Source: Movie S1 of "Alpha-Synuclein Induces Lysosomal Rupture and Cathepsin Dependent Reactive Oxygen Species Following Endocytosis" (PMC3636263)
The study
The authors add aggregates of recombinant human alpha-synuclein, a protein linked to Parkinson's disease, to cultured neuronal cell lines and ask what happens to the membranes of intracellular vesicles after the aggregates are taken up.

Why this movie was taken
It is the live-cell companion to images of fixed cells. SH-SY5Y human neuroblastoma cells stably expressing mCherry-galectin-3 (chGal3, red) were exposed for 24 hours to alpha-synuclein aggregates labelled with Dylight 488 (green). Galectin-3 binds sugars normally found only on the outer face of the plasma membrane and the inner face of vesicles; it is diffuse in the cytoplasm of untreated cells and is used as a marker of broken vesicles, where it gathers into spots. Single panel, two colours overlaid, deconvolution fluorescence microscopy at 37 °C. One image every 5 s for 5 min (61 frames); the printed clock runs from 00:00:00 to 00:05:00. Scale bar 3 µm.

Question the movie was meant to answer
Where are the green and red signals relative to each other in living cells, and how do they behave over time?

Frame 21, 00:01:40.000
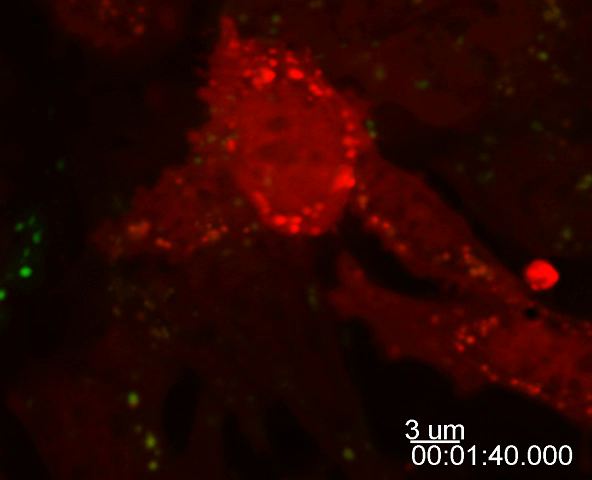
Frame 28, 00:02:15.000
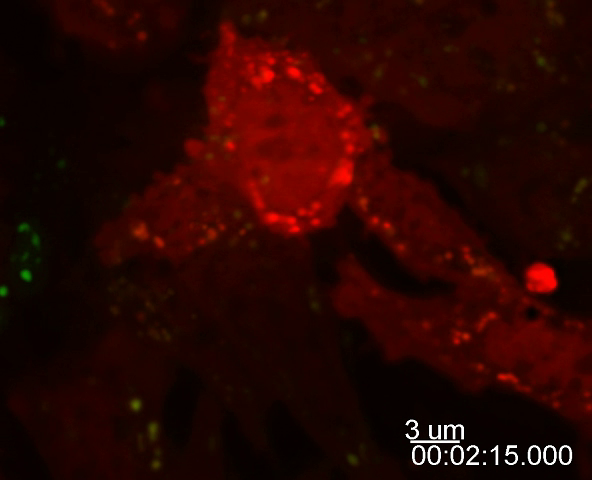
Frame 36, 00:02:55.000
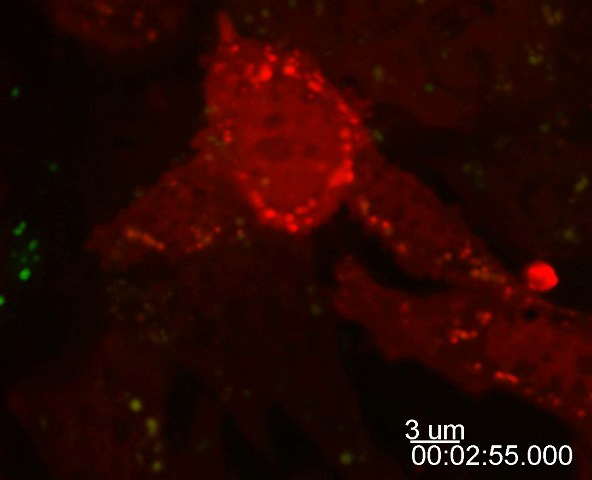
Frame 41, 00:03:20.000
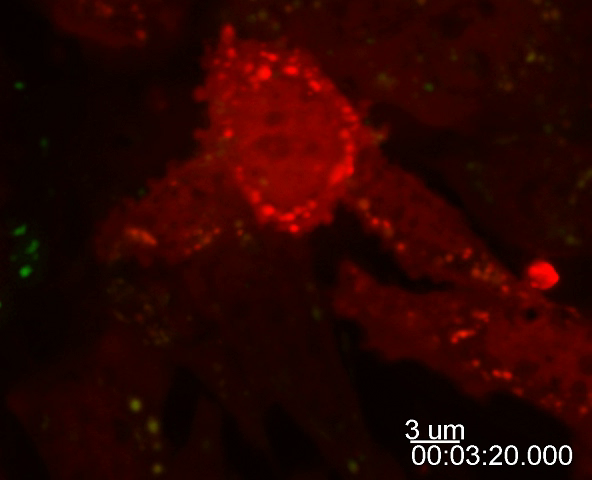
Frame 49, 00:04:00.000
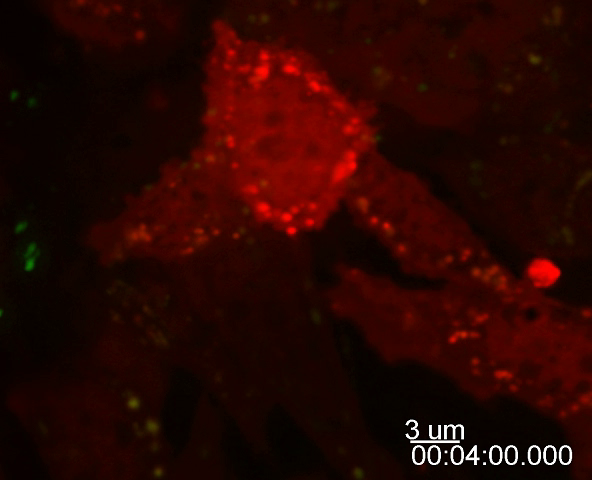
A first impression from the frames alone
ChGal3 spots join into a curved tubule-like string, then divide into a rod and a separate spot. Frames: at 1:40 this group is a cluster of round spots plus a short separate row. By about 2:15-2:30 they form a nearly continuous curved string roughly 2 µm long. By about 2:50 it has divided into a straighter rod lying crosswise and a separate spot, and the rod lasts in altered form to the end. The notes describe a rod only at this cell's lower margin (from about 2:00), so similar linear structures form at two places in one cell. Known: lysosomes and endosomes can form tubules, and damaged lysosomes have been reported to tubulate in other systems. Inference: chGal3-coated compartments may tubulate, fuse and divide, or be tethered in a row, rather than being inert wrecks. Round vesicles lining up along a microtubule below the resolution limit would look the same.

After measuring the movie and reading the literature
Broken lysosomes line up, then swap a piece
In one living cell fed alpha-synuclein clumps, a row of spots marking broken lysosomes stretched across to a second group for about 25 seconds and then parted, leaving a small piece with the second group; this happened once, and the image cannot settle whether the row was separate vesicles in file or one thin tube.

Galectin-3 spots mark lysosomes whose membrane has been opened. The first reader saw such spots join into a string and divide. I followed this as one event in one cell; the only other movie shows fixed cells and cannot test it. The decisive tests (a membrane marker, super-resolution, bleaching one end, microtubule loss) cannot be run on this file.

The sequence is real. Two groups of spots beside a nucleus start with a background-level gap between them. From frame 25 the upper group draws out into a thin file; in frames 29-33 its tail faintly reaches the lower group, making a string about 2.1 µm long. In frame 34 a piece 0.8 µm long is free between them, and five seconds later it is the end of a rod belonging to the lower group. Red signal leaves one group and appears in the other, about a quarter of the upper group's, the total staying within 227-257. The nucleus moves at most half a pixel per frame, the piece five or six. The string does not simply divide; it passes a piece on.

Whether it is a tubule is unsettled. Against my preferred reading, separate vesicles in file: with simulated controls, the fits of frames 26-31 fall on the side of a tube, and only frames 32-34 lean to beads at the wider assumed spot size. The fits leave more unexplained than the simulations, so I do not treat them as proof of a tube. The piece also swings as a unit, and in 10 of 26 later frames its end is not distinct.

For separate vesicles: the upper group was several spots beforehand; a lasting dip marks the place of parting; the segments mostly keep different green-to-red ratios, 0.14 for the piece, 0.09 for the spot it leaves, 0.19 for the one it joins, though they nearly meet at frame 39; and in 16 of 26 later frames the end of the rod is a distinct spot. Fig. 3A shows a file of resolved round galectin-3 spots in another, fixed cell.

Elongated galectin-3 objects are common in this field, so the string's shape is ordinary; the followed hand-over is the unusual part. The paper says only that the labels stay together during brief trafficking. Tubules cut from chemically damaged lysosomes are known.

My estimate: vesicles in file 0.6, a tubule that is cut 0.3. Cause, track, fusion and any role of alpha-synuclein are untested.

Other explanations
1. True tubulation and scission: a chGal3-coated tubule grows from the upper group, reaches the cluster, is cut, and the piece docks or fuses. Probability about 0.3. For: fits of frames 26-31 lie on the tube side of the simulated controls; width at the optical limit; total signal steady; damaged lysosomes tubulate after LLOME. Against: several spots beforehand, distinct green/red ratios, the rod's end distinct again in 16 of 26 later frames.

2. Overlap in depth. Probability about 0.07. For: single deconvolved view, no z-stack. Against: the signal lost by one group appears in the other in the same frames.

3. Drift, focus, saturation or compression. Probability about 0.03 for the whole event. Against: nucleus nearly still, not saturated. Compression may well affect the fine beading and the fits.

4. Fusion of the piece with the cluster, possible under either of the first two. Not shown: its green/red ratio mostly stays its own and its end is distinct again later.

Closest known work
Nearest opened: PMC12459091 (J Cell Biol 2025; opened in part). LLOME-damaged lysosomes form LRRK2/JIP4-dependent tubules along tyrosinated microtubules, resolved into vesicles that contact healthy lysosomes; about 66% of LRRK2-positive lysosomes carry galectin-3; tubules described as negative for lysosomal membrane markers. Same: damaged lysosomes, thin extensions, scission. Different: other cells and damaging agent; no galectin-3-coated tubule in the passages read.
PMC5550496 (Sci Rep 2017; opened in part): live mCherry-galectin-3 with alpha-synuclein seeds and LAMP1; follows rupture and seeding; no joining or splitting in the passages read.
PMC3636263 (source; opened): files of chGal3 spots in fixed cells.
PMC11188082 (not opened): preprint of the first. PMC7224388 (not opened) and PMC8610251 (not opened): recycling after damage, and general lysosome fusion-fission cycles.
Left as new: one live example of galectin-3-marked compartments, in an alpha-synuclein-treated cell, passing a piece from one group to another.

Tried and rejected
- Bead versus tube fits with simulated positive controls: the method can separate the two in simulation, but the movie gives a split answer (tube side in frames 26-31, bead side in 32-34 at 5.8 px) with residuals larger than simulated. This counts against my preferred reading and is not used to support it.
- Bead number by an information criterion: keeps rising to 5-7, driven by uneven blobs and compression; not used.
- Tail width as a test: at the optical limit, uninformative.
- Field-wide spot widths: contaminated by non-round objects and scale-bar text.
- Field-wide count of elongated objects: shows they are common, but picks up crowded spots and edges; not a count of tubules.
- Drift, frozen frames and saturation: rejected.
- Searches for galectin-3-positive tubules or interactions between ruptured lysosomes: no closer case.

